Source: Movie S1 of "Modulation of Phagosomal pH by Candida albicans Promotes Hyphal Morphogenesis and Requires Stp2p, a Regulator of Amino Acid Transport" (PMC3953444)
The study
The authors co-culture the fungal pathogen Candida albicans with mouse RAW264.7 macrophages and compare wild-type fungus with a mutant lacking STP2, a transcription factor that regulates amino acid permease genes, to study how the fungus and the immune cell affect each other after uptake.

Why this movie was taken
It is the wild-type reference for a companion movie of the mutant. Log-phase wild-type C. albicans, grown in YPD at 30°C, were washed and added in equal number (3×10^6 each) to macrophages adhered to a glass-bottom dish, in CO2-independent RPMI at 37°C. Single greyscale panel from an inverted microscope; it appears to be transmitted light, with no fluorescent marker described. The caption gives one image every 3 min for 9 hours, but the file has only 85 frames, so the real time per frame is uncertain. No clock or scale bar is visible in the first and last frames.

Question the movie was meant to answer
What happens to wild-type C. albicans cells and to the macrophages over hours of co-culture?

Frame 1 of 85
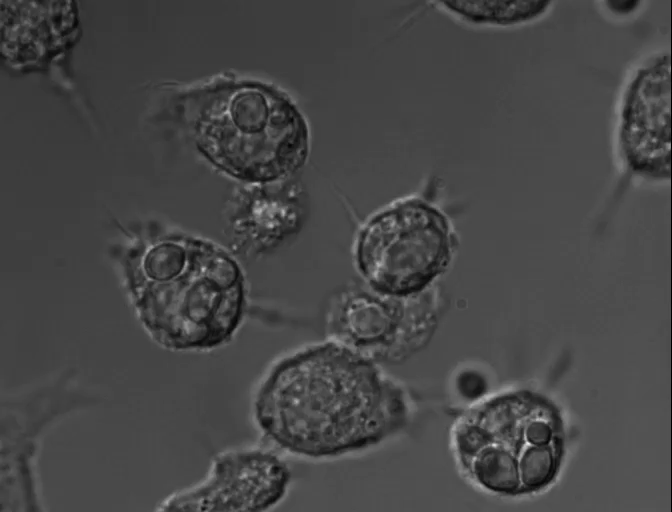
RAW264.7 macrophages have already engulfed *C. albicans* yeast, so the contest inside the phagosome is starting. Several macrophages hold smooth, sharply outlined round to oval bodies, most likely yeast in membrane-bound phagosomes. The macrophage with three such bodies packed together, beside a dark round cell that is probably an uningested yeast, shows how unevenly the fungi are shared. Other macrophages show no obvious cargo. The paler compartments in the enlarged macrophage could be yeast out of focus or fluid-filled vacuoles.

Macrophages normally recognise fungal wall mannans and β-glucans through receptors such as Dectin-1, wrap the yeast using actin, then fuse lysosomes with the phagosome to acidify it and deliver hydrolases. In one model, *C. albicans* counters this by importing and catabolising amino acids, releasing ammonia that raises phagosomal pH and favours the yeast-to-hypha switch; Stp2 induces the permeases for that uptake, and this wild-type strain retains it. Other work disputes the order, finding that hyphae grow in acidic phagosomes and alkalinise them by stretching and damaging the membrane (PMC6134096).

No hyphae or germ tubes are evident yet, and most macrophages keep intact outlines with thin adhesive processes. Two pale, granular cells may be flattened or already damaged. The test is whether the yeast stay contained or germinate, and whether their hosts survive.

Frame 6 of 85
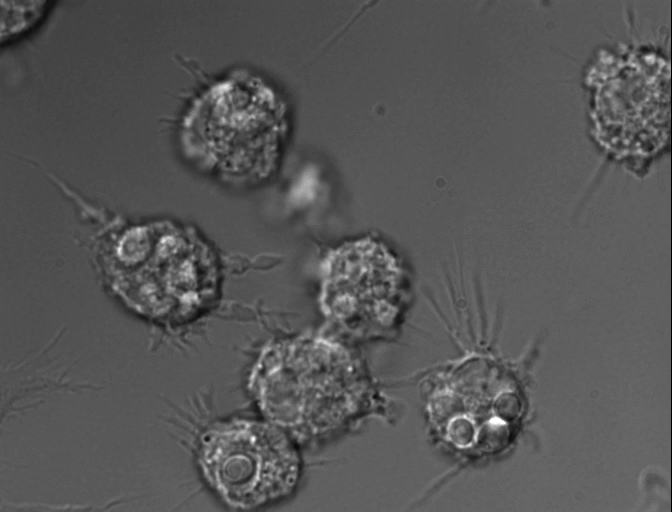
The macrophages are still capturing yeast, so uptake continues while the first yeast sit in phagosomes. The large granular macrophage in the middle, which showed no cargo at first, reaches a broad protrusion toward its upper neighbours with a round yeast at the tip. Within the next two frames the yeast lies inside the protrusion and then in the cell margin, as the macrophage pulls back and rounds up; after that the yeast can no longer be picked out against the granular interior. Actin-driven membrane advance around the yeast, followed by contraction, probably drives this. The macrophage below it gains a sharply outlined yeast just after a free one lay between the two cells, so it most likely engulfed that one.

The macrophage with several yeast retains them without obvious bursting. I see no convincing germ tube: the beaded strands between cells look like macrophage processes or retraction fibres. The rougher surfaces and more visible fibres partly reflect a focal shift, so they are weak evidence of activation or damage. The pale granular cell blurs with that shift, leaving its fate unclear.

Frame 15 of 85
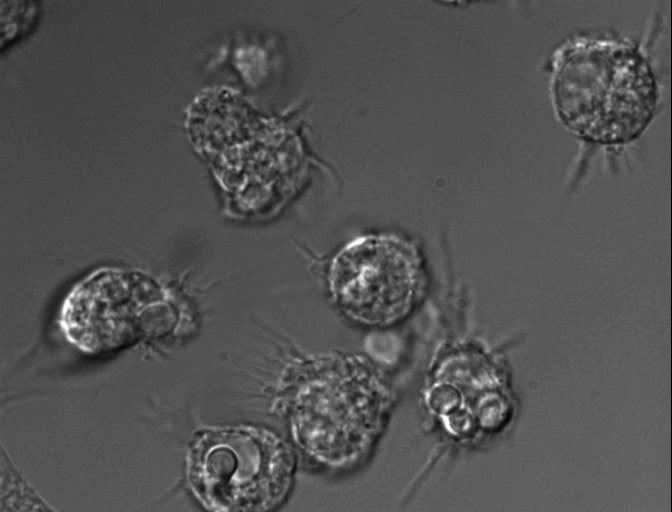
The macrophages remain vigorously motile with cargo aboard, so ingestion has not yet crippled them. The upper macrophage sends a broad protrusion to its left-hand neighbour, retracts and rounds up, then elongates again, while the smaller macrophage just above the granular one (the central macrophage from here on) stretches sideways before rounding. This speed and reversibility suggest cycles of actin-driven extension and myosin contraction, rather than the irreversible swelling expected of lysis.

The macrophage with several round bodies keeps them but rearranges them, perhaps through cytoskeletal transport or simple crowding. In the lowest macrophage, the sharply outlined body now sits eccentrically beside a larger pale compartment, probably an enlarged, fluid-filled phagosome or adjoining vacuole. The dark extension below that body could be an early germ tube, a bud or a membrane fold; it needs sustained elongation to settle it.

I see no definite hypha or host rupture. Because several round bodies change in apparent size or vanish, the earlier notes probably counted some vacuoles as yeast.

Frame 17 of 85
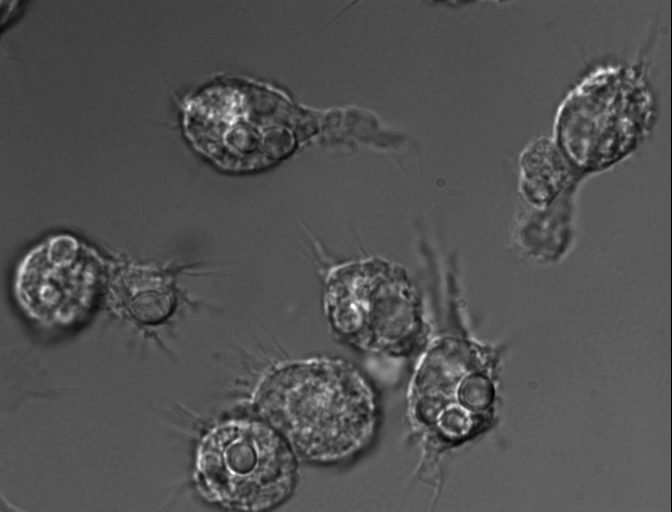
The macrophages keep reshaping themselves around their cargo, and containment still holds. The left macrophage shifts its cell body away from a thin, spiky, adherent extension, and one large round compartment ends up in that extension instead of in the cell body. Its smooth rim and clear interior suit a fluid-filled vacuole at least as well as a yeast phagosome. The upper macrophage goes from a two-lobed form to a teardrop with a long tail, carrying two round bodies near the tail's base. Beside the right-hand macrophage a granular lobe and flattened fan appear, probably a rapid protrusion, though a small neighbouring cell could look similar. Local actin assembly and cortical contraction could explain these changes.

In the lowest macrophage, the dark extension and pale compartment seen earlier are no longer visible, leaving a smooth round body near the centre. This weakens the germ-tube reading, since a true hypha should persist and lengthen. No macrophage visibly ruptures. The pale object that had followed the upper macrophage disappears as a bright granular patch shows up inside the pole it had touched, so it may have been engulfed, although drift out of view is possible.

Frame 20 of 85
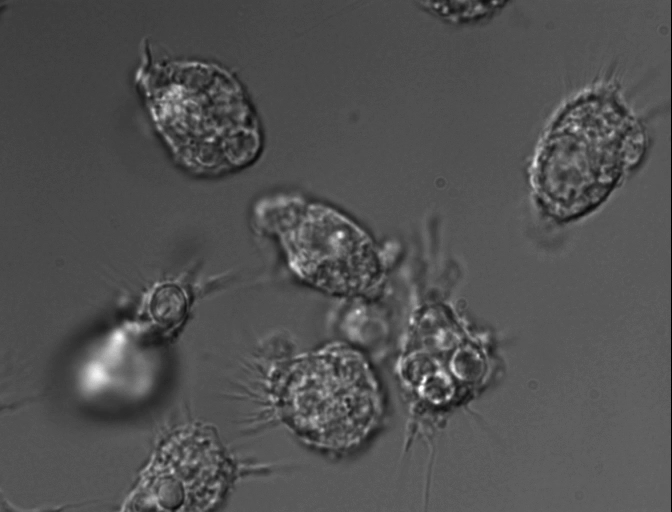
The left macrophage appears to be losing its grip on the dish while its cargo stays anchored. Its body first pulls further from the spiky extension, then becomes a bright mass out of focus, still tethered beside the compartment, as if it had rounded up and lifted off. Loss of adhesion with cortical contraction would explain this. Rounding for mitosis or early death is also possible, as is a second cell settling there. The extension shrinks around the compartment, which now shows an inner outline, so a yeast in a phagosome becomes likelier than the empty vacuole I favoured.

The other macrophages remain motile: the upper one withdraws its tail, the central one advances with a blunt lobe, and the lowest separates from its neighbour, keeping its round body. The right-hand macrophage draws in its lobe and fan, supporting a protrusion. The three clustered bodies stay enclosed in their host, with no definite hypha, so any fungal escape has yet to show.

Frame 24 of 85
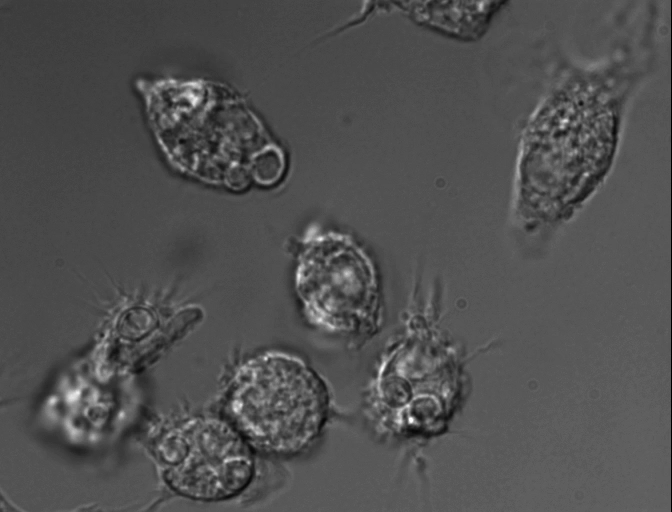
A fungal cell in the left macrophage has probably switched to hyphal growth, the first convincing sign here. A blunt finger appears beside the round compartment and becomes a longer, parallel-sided rod with a rounded tip, as expected of polarised tip growth. It runs alongside the compartment, so its parent yeast may lie nearer the cell body. Macrophage membrane may still sheathe it; a stiff pseudopod remains possible unless it keeps elongating. The macrophage body meanwhile returns partly into focus, granular and still attached, which weakens my earlier detachment or death reading.

In the upper macrophage, a round body moves from the interior to the margin and bulges outward, with a smaller one beside it. Cortical contraction may be pushing phagosomes or vacuoles outward, and expulsion could follow, but both remain attached; blebs are less likely, since similar bodies were inside beforehand. The lowest macrophage, still carrying round bodies, moves against its neighbour, and the right-hand one repeatedly spreads thin lamellae. No host visibly ruptures.

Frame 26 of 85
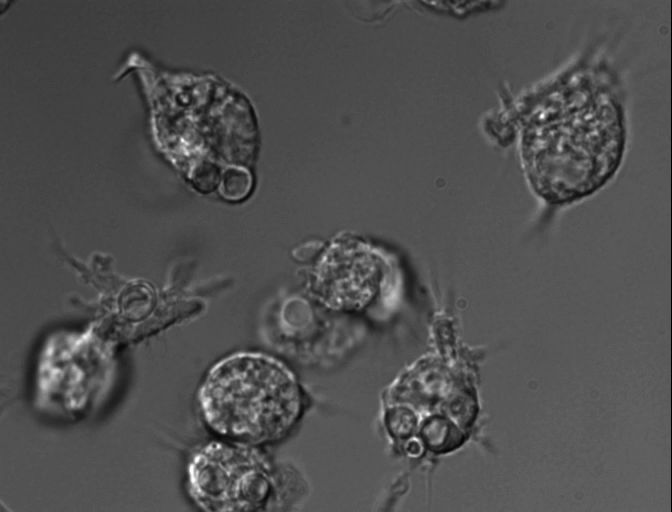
The left macrophage is remodelling its membrane around the finger, whose hyphal identity is still probable but untested. The finger neither lengthens nor retracts over these two frames, too short an interval to decide; its tip stays blunt while its edge grows fine spikes and similar arms appear around the round compartment. A rigid hypha under a thin macrophage sheath would explain a stable core with filopodia sprouting from its surface, although an actin-supported protrusion could also look like this. The compartment keeps its rim, but its inner structure shifts, so its contents remain uncertain.

The upper macrophage keeps both round bodies at its margin as its opposite tail lengthens and bends, so expulsion has not followed. The lower-right macrophage also retains several round bodies and extends a blunt process. Beside the central macrophage, the pale granular patch present since the start comes into focus as a flat, ring-bearing body, more likely a separate cell or remnant than a new protrusion. The right-hand macrophage elongates, then rounds up within a frame, so it is still contractile. No host visibly ruptures.

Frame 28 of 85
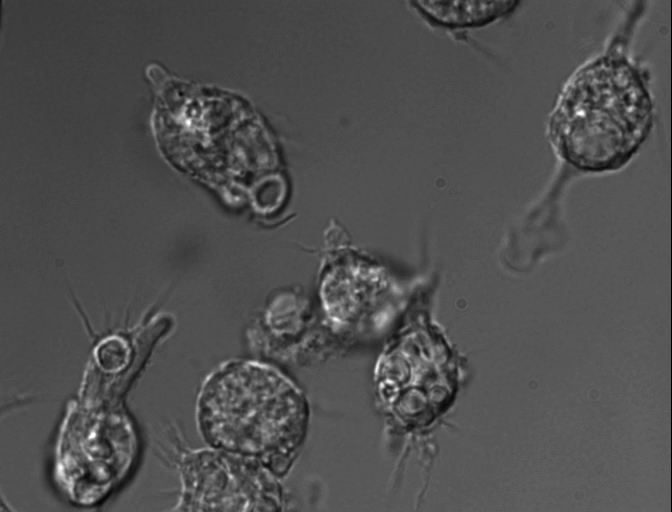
The macrophages are pulling in protrusions and re-spreading while keeping their cargo, so containment still holds. The left macrophage is reattaching: its body returns to focus and joins the extension through a broad neck, which argues against the detachment or early death I considered. Its side arms shrink to fine filopodia or retraction fibres. The blunt finger swings with the neck and broadens into it at the base; it holds its length, about two compartment diameters from the compartment's centre to the tip, while the softer arms beside it withdraw. That persistence fits a stiff, sheathed hypha, though it does not exclude a macrophage protrusion. The rimmed compartment stays at the fork.

The round macrophage below centre flattens against its lower neighbour, then rounds up again, a reversal that fits contractility better than lytic swelling. The right-hand macrophage becomes bipolar, drawing out a stalk that ends in a thin lamella. In the lower-right macrophage, the round compartments shift inward and more become visible as it narrows, through rearrangement, vacuole formation or a change in focal plane. The upper macrophage keeps its marginal bodies. I see no clear hypha or host rupture.

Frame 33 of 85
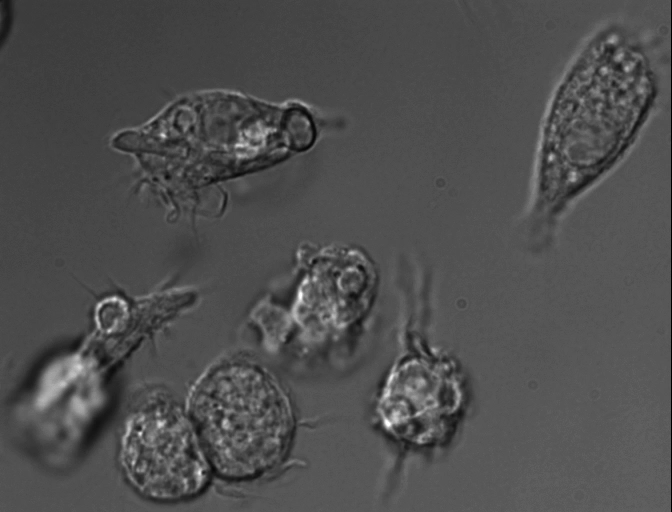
The macrophages keep extending and withdrawing while holding their cargo, but the left macrophage's finger is now growing. It reaches from about 1.9 to about 2.5 compartment diameters beyond the compartment's centre, even as its surface sprouts filopodia and its tip looks fine in one frame and blunt in the next. Net elongation through such membrane changes favours a hypha extending under a macrophage sheath, although a lengthening pseudopod or a shift of the compartment could contribute. The host has not fully re-adhered: its body joins the extension in focus, then rises out of focus again, probably from repeated weakening of adhesion and contraction. The rimmed compartment stays in the anchored arm.

The upper macrophage carries its large round body at one pole without expelling it, while curved ruffles appear and vanish nearby. At the opposite pole a blunt, parallel-sided knob nearly disappears, then a smooth rod reaching into the cell body becomes visible. This could be a sheathed germ tube or a membrane fold; only persistent elongation would distinguish them.

The right-hand macrophage pulls in its stalk and becomes spindle-shaped. The lowest macrophage spreads toward the left one, then rounds up beside its neighbour; they were already separate cells, so this is not division. No host visibly ruptures.

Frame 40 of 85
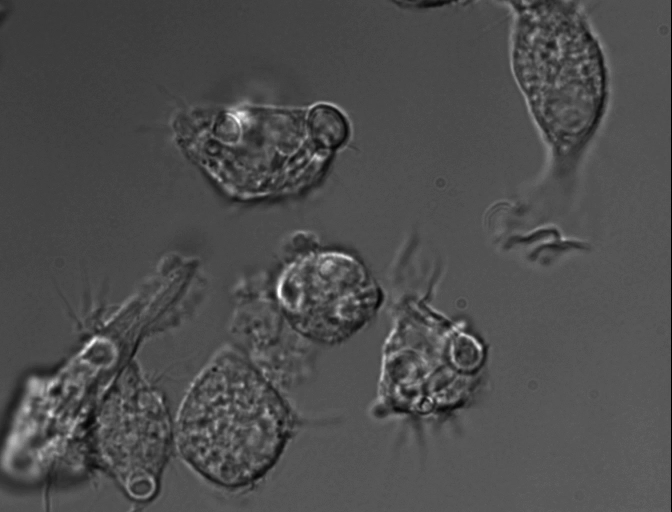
*C. albicans* is probably germinating inside three macrophages that still hold their shape, so containment is coming under strain from within. In the left macrophage the finger lengthens to about four compartment diameters beyond the compartment's centre, ending as a straight, nearly parallel-sided core fringed by thin ruffled membrane. Wall-driven tip growth under a macrophage sheath best explains this, though part of the change is the compartment shifting from the arm's edge into it. In the lower-right macrophage a straight rod with a rounded tip now runs from the round body at the margin to the opposite corner and stays attached through several frames, as expected of a yeast with its germ tube; the host membrane drapes over it.

In the upper macrophage the rod at the pole opposite its marginal body blurs in some frames but returns as a blunt finger in the same place, so a germ tube is likelier than a membrane fold. The small lower macrophage elongates against the left one, carrying a round body to its far pole. The right-hand macrophage moves away, trailing a tail whose end opens into a ruffling lamella, so cytoskeletal activity remains vigorous. No host visibly ruptures.

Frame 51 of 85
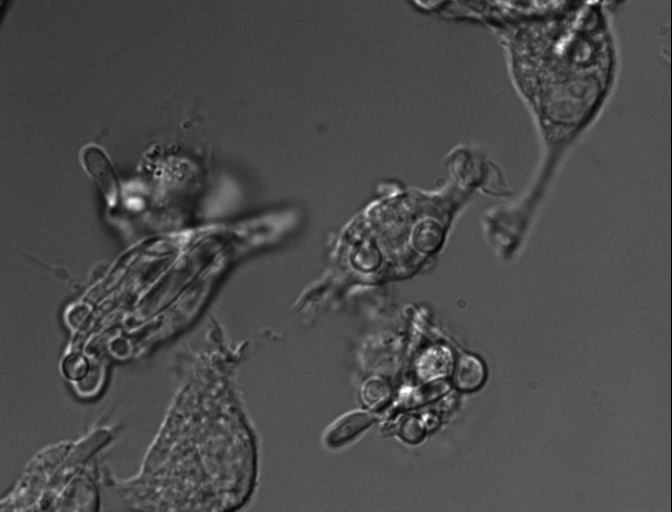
Containment has failed in two macrophages, and *C. albicans* hyphal growth is now convincing. The upper macrophage, intact shortly before, collapses within one frame into a granular remnant under a thin, round membrane balloon that later disappears, leaving a stiff, parallel-sided fungal filament projecting where its polar rod had been. The lower-right macrophage first bulges around a second blunt projection that lengthens over several frames, then loses its outline, exposing elongated and round fungal cells.

Sudden collapse with ballooning suits lytic death. In other work *C. albicans* triggers NLRP3-inflammasome pyroptosis, but RAW264.7 cells lack the adaptor ASC (PMC6362307), which makes that route less likely here. The hyphal toxin candidalysin can lyse phagocytes without the inflammasome (PMC6189146), and hyphae can pierce membranes; this movie cannot separate these causes.

The left macrophage stays intact though long rods now run through its body, strengthening the sheathed-hypha reading. The small lower macrophage also shows a projecting rod, probably a germ tube. The central macrophage pulls away from the pale flat cell beside it, which breaks into a string of debris, and it now shows two ringed bodies, one possibly taken from that remnant. It and the right-hand macrophage still extend processes, so host fates are diverging.

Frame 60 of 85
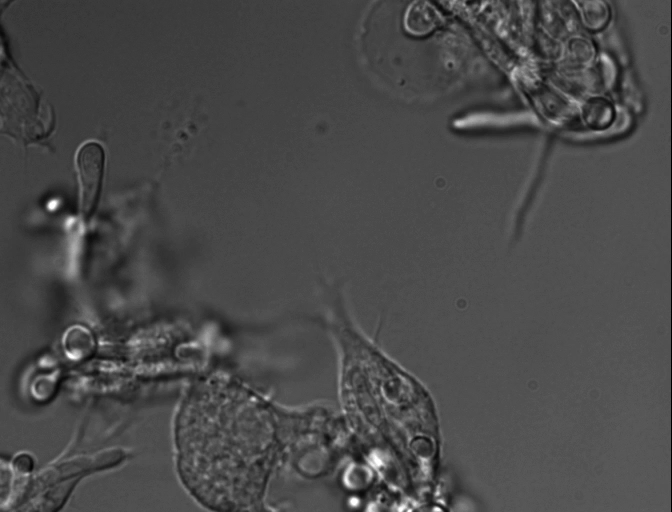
Escape has spread to the left macrophage, which held its hyphae through several frames and then collapsed abruptly into a narrow, granular sleeve around a bundle of stiff filaments, with round parent yeast at one end. The sudden collapse again suggests lysis after prolonged hyphal growth, by mechanical rupture, toxin or another route. The right-hand host cluster is following: round fungal cells crowd its margin, a thick hypha emerges and lengthens, then a thin membrane balloon appears beside it. At least one host there has probably lysed, although the balloon could belong to the neighbour.

Other macrophages are still hunting. At the left edge an elongated two-cell fungal chain with a constricted neck lies free, then a macrophage spreads ruffled, spiky membrane over it, probably engulfing it. The central macrophage, still carrying two round bodies, migrates onto the lower-right remnant, and the fungal clump then shifts with it; complete uptake is not visible. The granular macrophage also stays intact and reaches toward the same clump. It took up a yeast early on that has shown no visible germ tube, so its survival is compatible with a link between hyphal burden and death without proving one. The small lower macrophage keeps its projecting rod, strengthening the germ-tube reading.

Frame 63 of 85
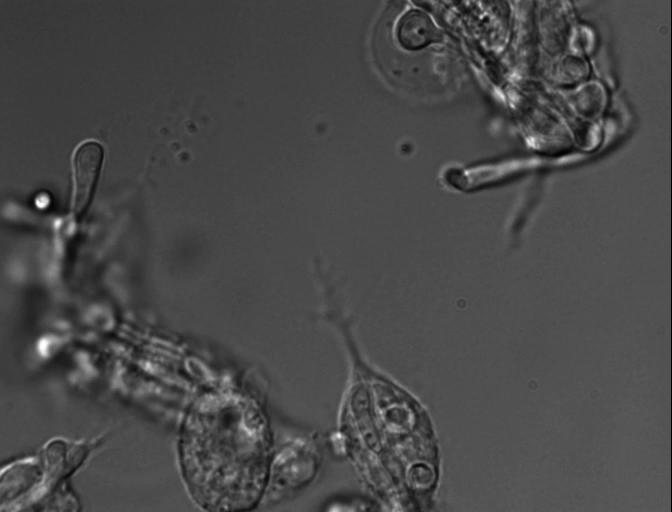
The surviving macrophages are now tugging on fungus released from dead neighbours. The left hyphal bundle swings as one stiff unit: it first tilts toward the central macrophage, with a strand joining the two, then pivots until its tips overlap the granular macrophage. That host narrows from a broad disc to a compact oval with larger internal compartments, so it is probably gripping and pulling the hyphae through actomyosin contraction. It may also be trying to engulf them, though overlap alone cannot show uptake.

The lower-right fungal clump slips away from the central macrophage, which weakens my engulfment reading. That macrophage stays intact and keeps its two round bodies; a long, beaded compartment alongside them could be an internal hypha.

In the right-hand cluster, the thick hypha swings outward with little clear lengthening, while the round cell by the balloon shows a neck, as expected of a yeast that has germinated. The small lower macrophage rounds up around its rod, then partly draws it in, so it is still contractile. I see no new host rupture.

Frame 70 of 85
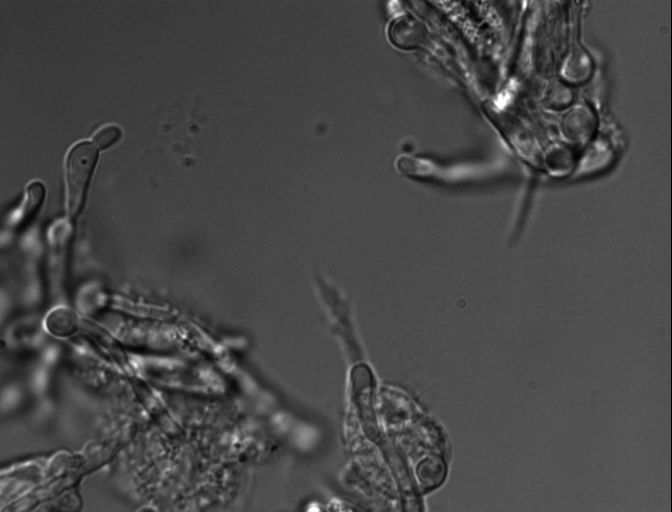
The granular macrophage is dying under the hyphal bundle, while the fungi keep growing. It spreads beneath the bundle, then its edge frays until only a diffuse granular carpet remains. Two sets of hyphae reach it just beforehand, from the bundle and from the small lower macrophage. It also took up a yeast early on that never visibly germinated, so outside hyphae, fungal toxin or that hidden cargo could be responsible.

The central macrophage still holds an outline and its long tail, although its lower side becomes looser and more granular. The rod inside it lengthens until its rounded tip reaches the base of the tail, which confirms the suspected internal hypha. Host membrane still wraps that tip, so the cell is strained and perhaps damaged, but not clearly lysed.

Above the bundle, the club-shaped fungal cell forms a bud-like outgrowth that enlarges with a constricted neck, so released fungus is still proliferating. The small lower macrophage's rod lengthens toward the granular cell, now clearly a hypha. At the right-hand cluster, the balloon vanishes and the thick hypha's tip advances outward, probably through growth plus displacement.

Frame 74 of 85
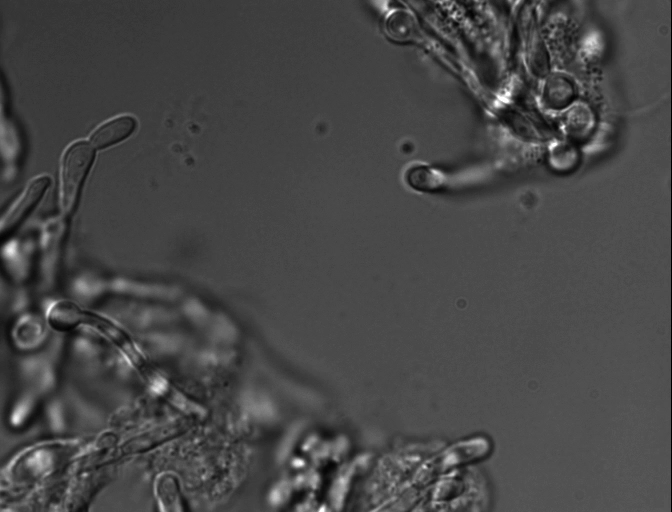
Two more hosts appear to lyse, one in the right-hand cluster and the central macrophage, while hyphal growth continues wherever containment has failed. The cluster host's smooth margin holds briefly, then within one frame gives way to scattered granules around exposed round fungal cells, with a faint membrane arc beyond. Its thin lower process breaks up around the same time. The thick hypha's tip jumps inward at the collapse, so its earlier advance was partly displacement.

The central macrophage first withdraws its tail and pulls into a compact, filopodia-bearing body around the hypha, which implies working contractility. Then its edge frays and its body turns granular and diffuse around the projecting hypha, making lysis likely.

The small lower macrophage's hypha lengthens steadily across the granular carpet, which shows no recovery, and another blunt fungal tip pushes in from beneath that carpet's lower edge. The bud on the club-shaped cell elongates, keeping its constricted neck, more like a pseudohyphal or elongated-yeast segment than a true hypha. Dead hosts thus impose no evident brake on fungal growth, though what nutrients sustain it cannot be seen.

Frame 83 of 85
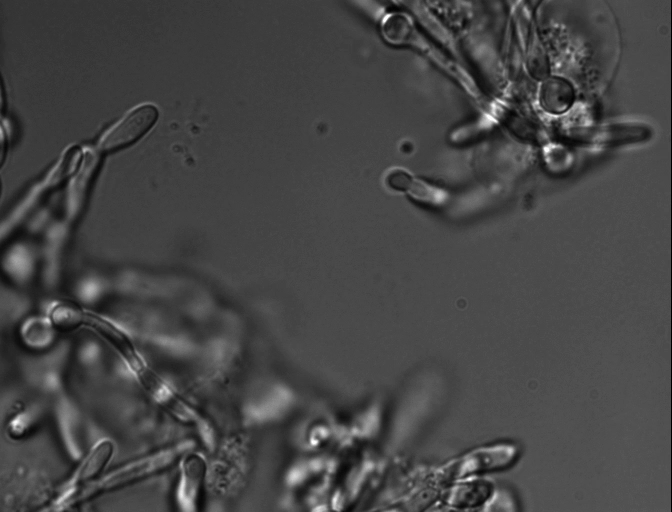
The small lower macrophage, the last host here still holding its shape, has probably lysed, leaving fungal outgrowth to dominate. Its curved membrane outline persists at first, then abruptly gives way to a faint granular patch around its hypha. That hypha shifts without clear net lengthening, perhaps because collapse released its anchorage. A small bump along it becomes a blunt side projection, either a new branch or an overlapping germ tube.

Elsewhere *C. albicans* keeps adding wall at its tips. The bud on the club-shaped cell lengthens, a filament pushes well beyond the right-hand cluster, and a second blunt tip appears on its opposite side. The cluster's thick hypha gains a narrower, constricted end, perhaps a new apical segment. A blurred column above the central remnant is probably a hypha growing out of the focal plane.

The faint membrane balloon persists beside the granular debris, and no macrophage visibly regains control. Nutrients could come from the medium or dead hosts; this movie cannot separate them or test Stp2's role.

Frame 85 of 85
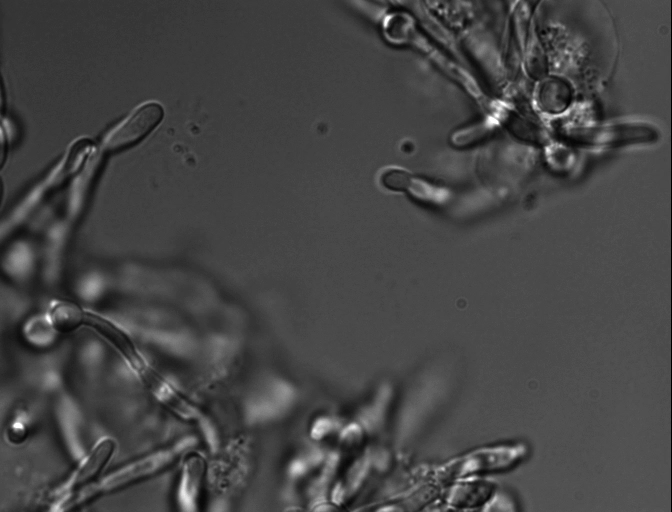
Wild-type *C. albicans* ends the movie still growing at its tips, while the macrophage remnants in focus show no renewed protrusion or contraction. The filament leaving the right-hand cluster advances a little further while its neighbouring round cells hardly move, and the thick hypha's apical segment extends beyond its constriction. Polarised delivery of membrane and wall enzymes probably drives this. The club-shaped cell and the lower-right filament also advance slightly, though shifting of their clumps may contribute. The small lower macrophage's hypha shows no clear lengthening, so tip growth is uneven.

In the central remnant, two rounded ends become distinct, probably fungal tips rising through the focal plane or being rearranged. The large blurred mass beside the lower hypha is too far out of focus to judge.

Overall, uptake gave only temporary containment: germination inside hosts preceded most visible collapses, and hyphae outlasted those hosts. The granular macrophage remains the exception: it took up a yeast early, showed no internal hypha, and frayed only once outside hyphae had reached it. The cause of lysis stays unresolved.

